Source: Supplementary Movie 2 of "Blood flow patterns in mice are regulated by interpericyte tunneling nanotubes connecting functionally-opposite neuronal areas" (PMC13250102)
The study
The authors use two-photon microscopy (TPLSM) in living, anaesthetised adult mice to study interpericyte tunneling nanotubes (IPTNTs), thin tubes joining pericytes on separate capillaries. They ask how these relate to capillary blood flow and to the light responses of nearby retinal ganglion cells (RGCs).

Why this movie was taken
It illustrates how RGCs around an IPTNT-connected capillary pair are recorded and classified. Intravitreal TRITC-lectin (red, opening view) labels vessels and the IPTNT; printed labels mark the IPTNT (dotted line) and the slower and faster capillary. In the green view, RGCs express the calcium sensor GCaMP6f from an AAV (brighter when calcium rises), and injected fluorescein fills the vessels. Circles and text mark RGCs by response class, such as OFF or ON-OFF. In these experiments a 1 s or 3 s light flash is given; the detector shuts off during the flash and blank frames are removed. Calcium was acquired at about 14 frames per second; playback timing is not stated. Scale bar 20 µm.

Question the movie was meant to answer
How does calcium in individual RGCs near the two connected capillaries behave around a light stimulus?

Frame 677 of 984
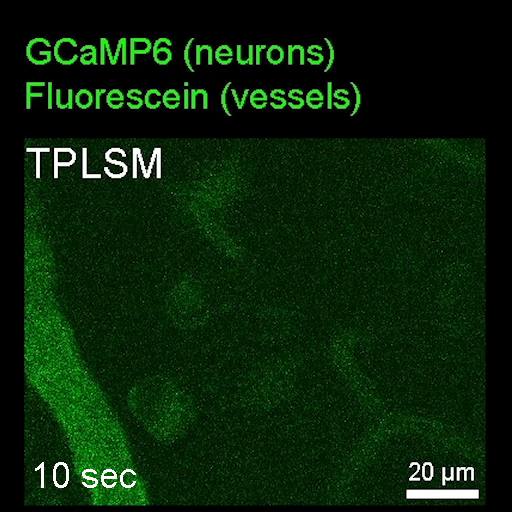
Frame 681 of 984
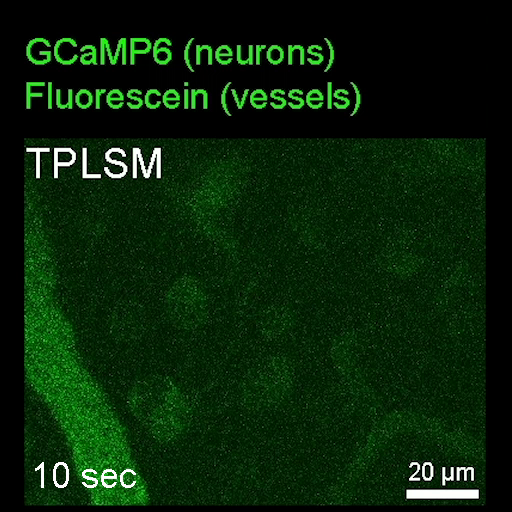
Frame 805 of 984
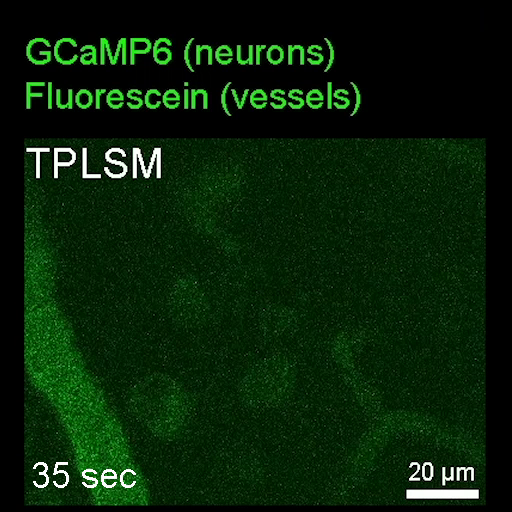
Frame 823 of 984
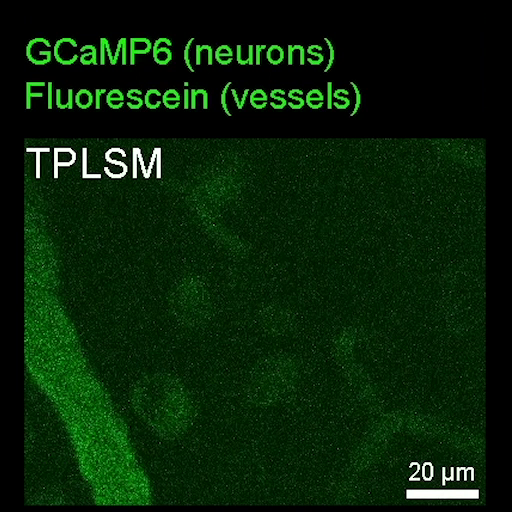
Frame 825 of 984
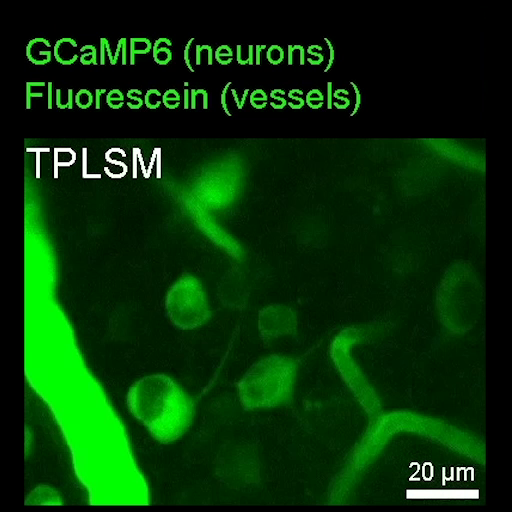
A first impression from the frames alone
Two neighbouring ON-OFF cells are suppressed after the flash and then rise together about 14 s later. Seen: after the flash both cells fall well below their pre-flash level (frame 702), recover by about 20 s on the clock (frame 730) and stand out together near 25-28 s (frame 758), above where they began. They then fade unequally (frames 786-805). Neighbouring somata and the adjacent capillary dye show no matching rise, so a focus shift is a poor explanation. Established: a simple light-offset response would come much sooner. Inference: shared amacrine inhibition followed by rebound, or electrical coupling between the two cells, could make them move together. The delay is also long enough for a vascular or metabolic influence, and these are the two sorted cells closest to the nanotube, so feedback from a local flow change onto the neurons is a more speculative option. One trial only; chance spontaneous activity is not excluded.

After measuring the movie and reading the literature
Two neighbouring retinal neurons dim, then rebound together
After one light flash, calcium in two neighbouring mouse retinal neurons drops to about half and then climbs past its starting level many seconds later, a slow course resembling the paper's own example of a light-silenced cell.

What cannot be tested comes first: there is no no-flash control, no repeat at one focus, no drug block and no flow measurement in this clip, so cause and mechanism stay open.

The observation itself is real. In the second recording two adjacent ganglion cells drop to about half their ongoing calcium signal after the flash, then rise well above it. The lower goes 12.8, 6.4, 19 and back to 12.3 grey levels; the upper 4.7, 2.0, 10.0 and 7.5. On the printed clock the peak is about 15 s after the flash. Of 12 somata measured, only these 2 show both phases. Drift in the plane is negligible until the last frames, and the nearby capillary does not follow.

The first reader thought there was one trial, but the movie has an earlier flash at another depth. There the lower cell is again suppressed (6.0 to 1.9) and only regains its baseline; the dim upper cell rises late (1.0 to 3.6) with uncertain suppression. So suppression of the lower cell repeats on 2 of 2 flashes, the joint overshoot on 1 of 2.

The plainest reading is ordinary retinal behaviour: light excites the cells briefly, silences them, and ongoing activity returns with an overshoot. The paper's own Supplementary Fig. 2B plots an OFF cell that falls silent for many seconds and then becomes strongly active again, and long light-driven silence is known in sustained suppressed-by-contrast cells. Against this, the movie's two OFF-labelled cells do not behave this way. Both members of our pair show a brief rise at the flash, so their ON-OFF labels are not contradicted.

Coupling is weakly supported. The traces look alike after the flash (r=0.82), but 5% of circularly shifted alignments do as well, and once the slow wave is removed no post-flash correlation is left (0.06 and -0.14). One pre-flash residual of 0.36±0.16 goes the other way. Vascular feedback has no measurement behind it; average faster-capillary flux just keeps falling for about 30 s.

Other points against a strong claim: surrounding rings fall and recover by about 1 grey level with the cells, the lower cell had a large bump before the flash, focus was held by hand, and Methods timing conflicts with the printed clock, which could put the peak near 6 s (inference). What remains new is one pair of adjacent cells sharing a course the authors already plot for a single cell.

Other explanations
1. Spontaneous late activity after a real suppression, about 18%. For: L has a large pre-flash bump, recovery timing differs between flashes, and the trace correlation is weak under circular shift. Against: both cells rise late on 2 of 2 flashes.
2. Focus shift or spill-over, about 6%. For: manual focusing; rings move about 1 grey level with the cells; capillary bend rises 1-2 levels near 757; other somata slowly dim. Against: L triples from trough; 10 of 12 somata and the capillary do not follow (z=1.1 against 17.2 for L).
3. Specific coupling of the two cells (electrical or a private shared amacrine input), about 8%. For: adjacency, joint slow course. Against: pre-flash r 0.06 and -0.04; after removing the slow part, post-flash r 0.06±0.12 and -0.14±0.14. One exception: recording-1 pre-flash residual r 0.36±0.16. Known gap-junction correlations are on millisecond scales, which this frame rate cannot test.
4. Vascular or metabolic feedback, about 3%. For: flow changes in the paper last tens of seconds. Against: mean faster-capillary flux declines for about 30 s with no matching peak. Flow was not measured in this clip, so untested.

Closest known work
Nearest: PMC13250102 itself (opened), Supplementary Fig. 2B: one OFF RGC with long suppression and late reactivation. Left as new: two adjacent cells labelled ON-OFF doing this together, n=1 pair, with the overshoot on 1 of 2 flashes.
PMC6119723 (opened): suppressed-by-contrast review; same sustained light suppression; differs in ex vivo steps, no long after-effect of a brief flash.
PMC11717361 (opened by keyword): 'Off suppressed' RGCs in ex vivo calcium imaging; same suppression below a high baseline; no paired delayed overshoot in passages read.
PMC3720567 (opened by keyword): neighbouring RGC spike correlations via gap junctions; same topic, but millisecond scale.
PMC5177742 (opened by keyword): ON crossover circuitry to OFF RGCs; mechanism lead only.
PMC8851476 (not opened; abstract opening only): earlier IPTNT glaucoma paper.

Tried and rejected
My own earlier claim that L lacks a flash-time rise: withdrawn after the frame-by-frame check. U-only transient as proof against spill-over: withdrawn for the same reason. High post-flash correlation as evidence for coupling: weak under circular shift. In-plane drift as cause: rejected. Field-wide after-effect: rejected, 10 of 12 somata differ. Settling the clock from decay constants (4.5-13 file frames): undecided. Repeats in Movies 1, 3, 4: no neurons imaged. Literature searches for multi-second delayed OFF or rebound responses: no direct match.

